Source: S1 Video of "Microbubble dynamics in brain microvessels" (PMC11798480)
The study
The authors perfuse juvenile Wistar rats (postnatal day 5-15), after death, with SonoVue microbubbles and dye, cut acute cortical slices 250 µm thick, and film microbubbles inside microvessels during ultrasound pulses like those used to open the blood-brain barrier.

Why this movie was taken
It is a microsecond-scale view of a microbubble in a microvessel. The paper gives about 5 µm for the bubble and 16.7 µm for the vessel before the pulse. The pulse is 1 MHz, 0.8 MPa peak-negative pressure, 15 cycles (15 µs); its start on the printed clock is not stated. Single greyscale transmitted-light panel, 60x water-dipping lens, 10-ns laser flashes, no fluorescent marker. 10 million frames per second (0.1 µs per frame), 256 frames, clock 0.1 to 25.6 µs. Scale bar length not stated.

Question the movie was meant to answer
How do a microbubble and the surrounding vessel wall behave during and just after a short ultrasound pulse?

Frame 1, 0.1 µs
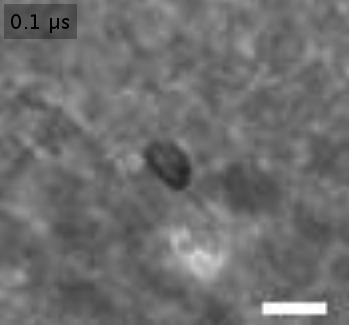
A gas microbubble sits inside a brain microvessel whose lining normally seals blood from neural tissue. Endothelial cells joined by tight junctions form that seal, supported by basement membrane, pericytes and astrocyte endfeet. None of these layers can be told apart here, and because the tissue was perfused after death, no heartbeat drives flow or distends the vessel. SonoVue is sulphur hexafluoride in a thin phospholipid shell. Its compressible gas should swell when pressure falls and shrink when it rises, about once per microsecond at 1 MHz. The experiment asks how far that motion, passed through the fluid, pushes and pulls the wall, a likely route to barrier opening.

For now the gas appears compact and intact, its dark, sharp outline coming from light refracted at the gas-liquid boundary. Surface tension should round a free 5 µm bubble, yet this outline is oval, so it may be two touching bubbles or one deformed by a neighbour or the wall. Its long axis roughly follows faint oblique lines that probably mark the vessel, although the walls are too indistinct to trace with confidence. No expansion or wall displacement can be judged from one frame, nor whether the sound has arrived.

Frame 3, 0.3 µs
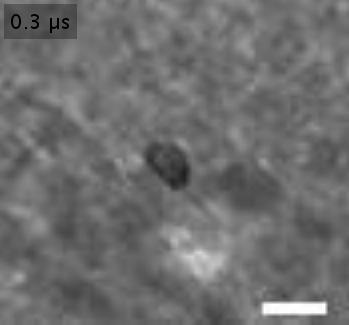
The microbubble holds its size, place and oval outline over these 0.2 µs, and the faint oblique lines beside it keep their course, so neither gas nor vessel wall is visibly moving. The slight differences at the bubble's edge are no larger than the frame-to-frame flicker of the tissue grain, so they do not show compression.

This interval is a fifth of a 1 MHz cycle. A bubble driven at 0.8 MPa would probably change radius noticeably in that time unless it were caught near a turning point. The simplest reading is that the sound has not yet reached it, or that only a weak leading edge has. If so, these frames give the resting baseline. Surface tension would round a free bubble this size within about a microsecond, and this one presumably sat in the vessel long before filming began. Something therefore holds the oval: probably contact with the wall, a stiff lipid shell, or a second bubble pressed against the first.

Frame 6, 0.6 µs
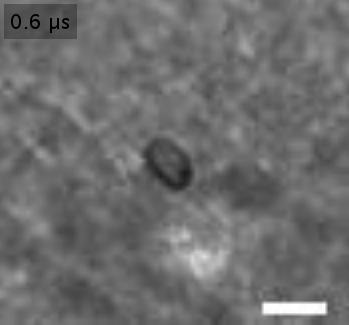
The microbubble has begun to swell, probably because falling acoustic pressure is letting its gas expand. Both axes lengthen progressively, by roughly a tenth, over 0.3 µs, with most of the growth in the last 0.2 µs. That exceeds the edge flicker seen before. If the resting bubble is about 5 µm across, its surface is moving outward at roughly 1 m/s, pushing blood-substitute fluid ahead of it. This is still a small excursion, consistent with the weak leading part of a pulse; rebound from an earlier compression is less likely, since none was seen.

As it grows, the bubble's flattened flank fills out and its centre lightens inside a continuous dark rim. The absence of a dividing boundary leans toward one bubble, but overlapping bubbles remain possible. It stays oval, so surface tension has not rounded it; a nearby wall may be restricting it. The surrounding tissue and faint vessel lines show no consistent outward shift, so any wall strain is still below what these frames resolve.

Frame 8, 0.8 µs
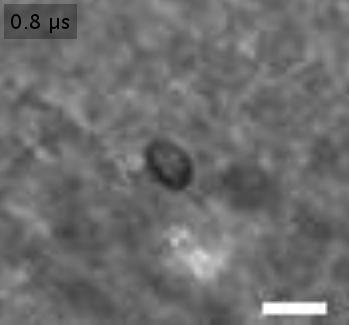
The microbubble has stopped swelling and may be starting to shrink, as expected if the acoustic pressure is now rising and pushing back on the gas. It holds its enlarged size to 0.7 µs, then draws in by a few per cent by 0.8 µs, mostly at one end of its long axis, while its centre dims slightly. That change is barely above the edge flicker, so the halt is firmer than the reversal. Growth from about 0.3 µs to a plateau near 0.6-0.7 µs fits roughly half of a 1 MHz cycle, which supports sound-driven expansion over slow gas growth.

The brain tissue itself gives a second sign of the sound. Since about 0.3 µs the whole field, far from the bubble as well as near it, has slid sideways together by roughly 0.2 µm, as tissue would when a pressure wave carries it along. This is a common sway, not an outward push, so the bubble is not yet measurably loading the wall. The uneven retreat leaves the bubble slightly less elongated; surface tension or a wall holding the other end could contribute. The rim stays continuous, with no sign of splitting.

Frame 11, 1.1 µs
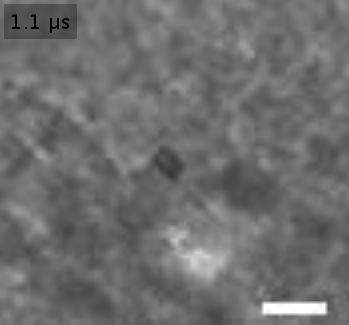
The microbubble is now being compressed, probably because rising acoustic pressure and the inertia of inrushing fluid are squeezing its gas. This confirms the tentative reversal at 0.8 µs. The bubble shrinks on all sides, losing about two-fifths of its length and width by 1.1 µs, and ends clearly below its resting size. The fastest step is from 0.9 to 1.0 µs. With its resting short axis taken as 5 µm, the surface moves inward at 4-5 m/s on average, faster than it expanded. Gas dissolution is probably too slow to explain this; re-expansion would show that the gas was retained.

The bubble becomes more angular but stays elongated, so surface tension is not rounding it. Its light centre nearly disappears, but no separate fragments are visible. A faint line beyond one end becomes clearer, especially at 1.0 µs; it may be part of the vessel wall exposed by the retreating bubble. The surrounding tissue sways back the way it came, as the next half of the sound wave should make it do, but it shows no consistent movement toward the bubble, so pulling on the wall remains unresolved.

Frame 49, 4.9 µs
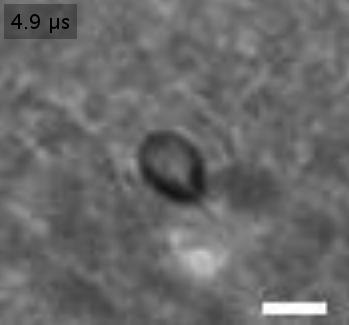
The microbubble is now being driven far harder, pulsating once per 1 MHz cycle and stretching its vessel with each swell. The tissue's side-to-side sway, which follows the sound itself, grew by less than half after the first cycle and has stayed level since about 2 µs. Most of the bubble's continued growth is therefore its own response building up, not a stronger drive. Its re-expansion confirms that gas was retained at 1.1 µs. With its resting short axis taken as 5 µm, that axis peaks near 11 µm at about 4.7 µs and has begun to shrink by 4.9 µs. Growth takes roughly 0.7 µs, but the collapse between 3.9 and 4.0 µs shrank the bubble by nearly two-thirds, a surface speed of 20-30 m/s, so inrushing fluid's inertia probably dominates.

The bubble regrows nearly round, then becomes a teardrop pointing along a faint line, which suggests uneven confinement by the wall, though attachment is possible. One continuous outline favours a single bubble.

Two faint lines flank it 16-17 µm apart on the same scale, matching the vessel width given, so they are probably the walls. They move apart as the bubble swells, by roughly a tenth of the resting width at this peak, and draw partly back at collapse. The optical halo reaches toward them at full size, but the collapse frames, free of halo, leave them still slightly wider than at rest.

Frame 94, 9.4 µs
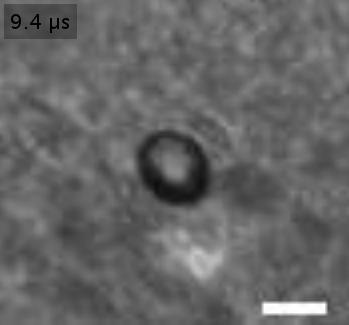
The microbubble has kept cycling for four to five more periods and now swings further, most likely because its response is still building up: the tissue's sway with the sound has stayed the same size. Loss of shell lipid or a loosening surround could let it swing more freely; neither is visible here. Its peak diameter at 8.7 µs is about a sixth greater than at 4.7 µs, with a short axis near 13 µm on the same scale and a long axis that nearly spans the 16.7 µm vessel. It then implodes to less than a third of its peak diameter by 9.1 µs, its surface reaching 20-30 m/s, and is regrowing by 9.4 µs. Its size and position nearly match those at 8.4 µs, and no fragments appear, so it shows no obvious gas loss from one cycle to the next.

The bubble regrows nearly round, then forms a teardrop pointing the same way as before, which favours a fixed, uneven constraint, probably the wall. The remnant at collapse lies across that axis, so the pointed end probably collapses furthest; no jet is resolved.

The flanking wall lines follow every swell and collapse, now standing roughly 15% further apart at the peaks than at rest. The tissue does not fully return. Averaged over a cycle, the tissue beyond the blunt end and along one flank has crept by roughly 0.4-0.7 µm since the start, while more distant tissue on the same side has hardly moved.

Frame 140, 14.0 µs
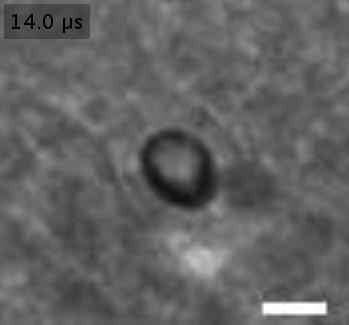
The ultrasound is still driving the microbubble at one cycle per microsecond, and the motion has settled into a steady rhythm, with peak size level since about 9.7 µs. Regrowth at 13.4 µs nearly repeats size, position and shape at 9.4 µs, arguing against substantial gas loss. The 14.0 µs view catches the bubble shrinking, much as at 13.0 µs.

The sampled collapse is more extreme: the bubble goes from near its 9.4 µs size to a faint smudge by 13.1 µs, its surface probably moving at 30 m/s or more. Gas must survive, because one round bubble returns by 13.3 µs. Brief fragmentation and re-merging remain possible, and no jet is resolved.

By 13.7 µs the bubble again forms a teardrop, about 1.4 times wider than at 9.4 µs, pointing the same way, which strengthens the case for a fixed constraint, probably the wall. The wall lines now part by almost a fifth of their resting distance at each peak, though the optical halo may exaggerate the last part. At collapse they come back to about 6-8% beyond rest, never inside it, so the vessel is being stretched repeatedly and no inward pull past its resting width is seen. The cycle-averaged creep of nearby tissue has reached roughly 0.7-0.9 µm. The response is therefore partly reversible and partly accumulating; barrier leakage cannot be judged here.

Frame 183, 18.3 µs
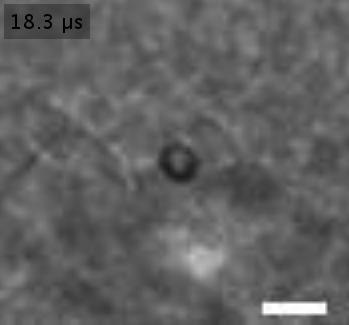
The strong ultrasound drive has faded, and the microbubble is now ringing down. The last full-sized swell comes near 15.7 µs. The tissue's sway with the sound then falls to about a quarter by 16-18 µs, so the 15 cycles end near 16 µs with only a weak tail. The bubble peaks at about half its driven size near 17.4 µs, halves in diameter by 17.8 µs, then regrows to a smaller peak by 18.2-18.3 µs. Its surface draws in at several metres per second, not 30. The swells are 0.8-0.9 µs apart, faster than the drive, which fits a bubble ringing at its own frequency.

As the drive ends, the bubble briefly loses its single shape. At 16.2 µs two unequal lobes sit side by side across the long axis with a rim between them, and by 16.4 µs they are one round bubble again. A smaller bulge reappears on the same side at 17.0-17.1 µs. The collapsing gas probably pinched in two and re-merged, though a strong shape oscillation could look alike. The teardrop is gone, so it probably required large swings against a constraint.

The flanking wall lines draw back from their stretched width as the swings die, as an elastic wall would, but they remain a few per cent wider than at the start. Nearby tissue is also still displaced by up to roughly 0.9 µm, so the recoil is incomplete. Gas loss must await the final resting size.

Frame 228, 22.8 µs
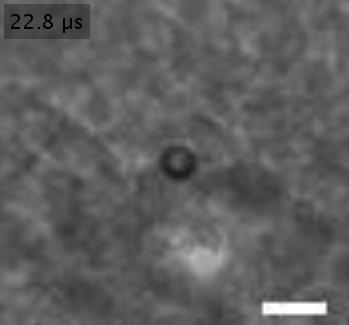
The microbubble has lost most of its motion as liquid viscosity, sound radiation, heat exchange and shell friction probably drain its energy, yet its oscillation does not simply die away. Its diameter halved during the cycle around 17.4-17.8 µs. By 20.7-21.8 µs it changes by only about 5%. Then it shrinks by roughly a tenth to a minimum near 22.3 µs and recovers by 22.7-22.8 µs, a larger swing than the one before, with a surface speed of 0.5-1 m/s. The rhythm remains near 0.9 µs, compatible with lightly damped ringing. A small increase of this kind needs some added energy, perhaps a faint echo, interference with a residual drive, or energy returning from shape oscillations.

The bubble stays in place as a single gas body, now almost circular instead of oval as at the start. Surface tension can round it now that violent pulsation has stopped; an initial pair may have merged, or a constraint may have been released. No fragments are visible.

The faint wall lines and neighbouring tissue have held still since about 18.3 µs, but not where they began: tissue beside the vessel remains displaced by about 0.7-0.8 µm. Elastic recoil that would happen within microseconds is therefore over, leaving an offset that is either slow to relax or permanent. Molecular damage or barrier opening could still be present, unseen.

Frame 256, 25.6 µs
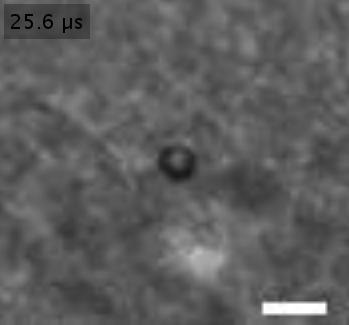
The microbubble's oscillation keeps growing, as it had begun to do by 22.8 µs. It dips further in each of the next three cycles, at 23.2, 24.1 and 25.1 µs. It swells to a peak near 24.7 µs, loses about a fifth of its diameter by 25.1 µs, and has regrown by 25.5-25.6 µs. Its surface moves at about 1.5 m/s. Purely free ringing should only decay, so energy is being added or returned. An echo from the lens or chamber is possible, but the tissue's sway, which betrayed the pulse, does not reappear above roughly a tenth of its driven size, so any such echo must be weak. Interference between ringing at about 0.9 µs and a weak 1 µs drive, or energy returning from shape oscillations, could also explain it.

The gas remains one nearly round body of similar peak size, so no further loss is detectable over these cycles, though true resting size cannot be read while it still moves. The wall lines and neighbouring tissue hold position, still up to about 0.7-0.8 µm from where they stood before the pulse. The movie therefore ends with the bubble retained and the tissue around the vessel not fully restored within 10 µs of the pulse; whether the barrier opened remains unseen.

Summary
A gas microbubble turns sound pressure into local fluid motion, which loads the endothelium, basement membrane and surrounding brain tissue. The bubble rested as an oval until about 0.3 µs, swelled by a tenth by 0.6-0.7 µs, then shrank by 1.1 µs. The whole tissue sways at 1 MHz with the passing sound, at full size from about 2 µs until about 16 µs. The bubble's peaks kept growing until 9.7 µs under that steady drive, so its own response built up, and then held level to the last large peak near 15.7 µs. With its resting short axis taken as 5 µm, that axis peaked near 14 µm, and its surface rushed inward at 30 m/s or more, so fluid inertia probably dominated collapse. Near 16.2 µs, as the drive ended, the gas showed two lobes and then became one round bubble. Its swing fell to about 5% by 21 µs, at a slightly faster rhythm, then grew again to a fifth by 25 µs. The lines that probably mark the vessel walls parted with every swell and drew back at collapse, while nearby tissue crept to a new position. Because the tissue was perfused after death, these are passive mechanical responses.

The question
The movie answers it for mechanics, not for the barrier. The bubble expands and collapses every cycle (about 1.7-15.7 µs), survives, and rings down once the drive ends. The two flanking lines, 16-17 µm apart at rest on the same scale, move with it: their spacing grows by up to about a fifth at the peaks and falls to about 6-8% above rest at collapse, never below it. The optical halo may exaggerate the widest values, but the collapse frames are free of it. Stretching, not inward pulling, is therefore what this vessel shows; in rat mesentery, wall invagination has been stressed (reviewed in PMC10945333). Recovery is incomplete: tissue beside the vessel ends displaced by up to about 0.7-0.8 µm and stays still for the last 7 µs. Two companion clips with the same settings sway equally but end within about 0.1 µm of their start, so this offset is local to this vessel and not a drift of the setup. Whether it relaxes later is not filmed, and no frame shows whether the barrier opened.

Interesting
1. The final bubble has a smaller outline than the resting oval (0.1 µs), its equivalent diameter down by roughly a fifth. If the oval was a cigar shape, about a third of the gas volume is gone. Gas escape or lipid shedding, perhaps during the two-lobed moment at 16.2 µs, is possible, but depth is unknown; confidence is moderate to low. Test: film true rest before and after pulses, with labelled shell lipid.

2. The tissue creep accumulated over many cycles and did not reverse when the drive stopped. Radiation force on the bubble could push the wall; in soft gels, single driven microbubbles indent the material by micrometres within tens of microseconds to milliseconds (PMC7605868). Slow viscous recoil or torn matrix are alternatives. Confidence is high that tissue moved, low for the cause. Test: film for milliseconds after the pulse, reverse the sound direction, and add labelled endothelium with tracer leakage.

3. The teardrop repeatedly points the same way, yet the bubble ends round, its centre shifted by about a fifth of a diameter, part of it carried by the tissue. A local wall contact or adhesion may have released; confidence in a fixed constraint is moderate, in release low. Test: vary bubble-wall distance in labelled vessels and compare with free bubbles.

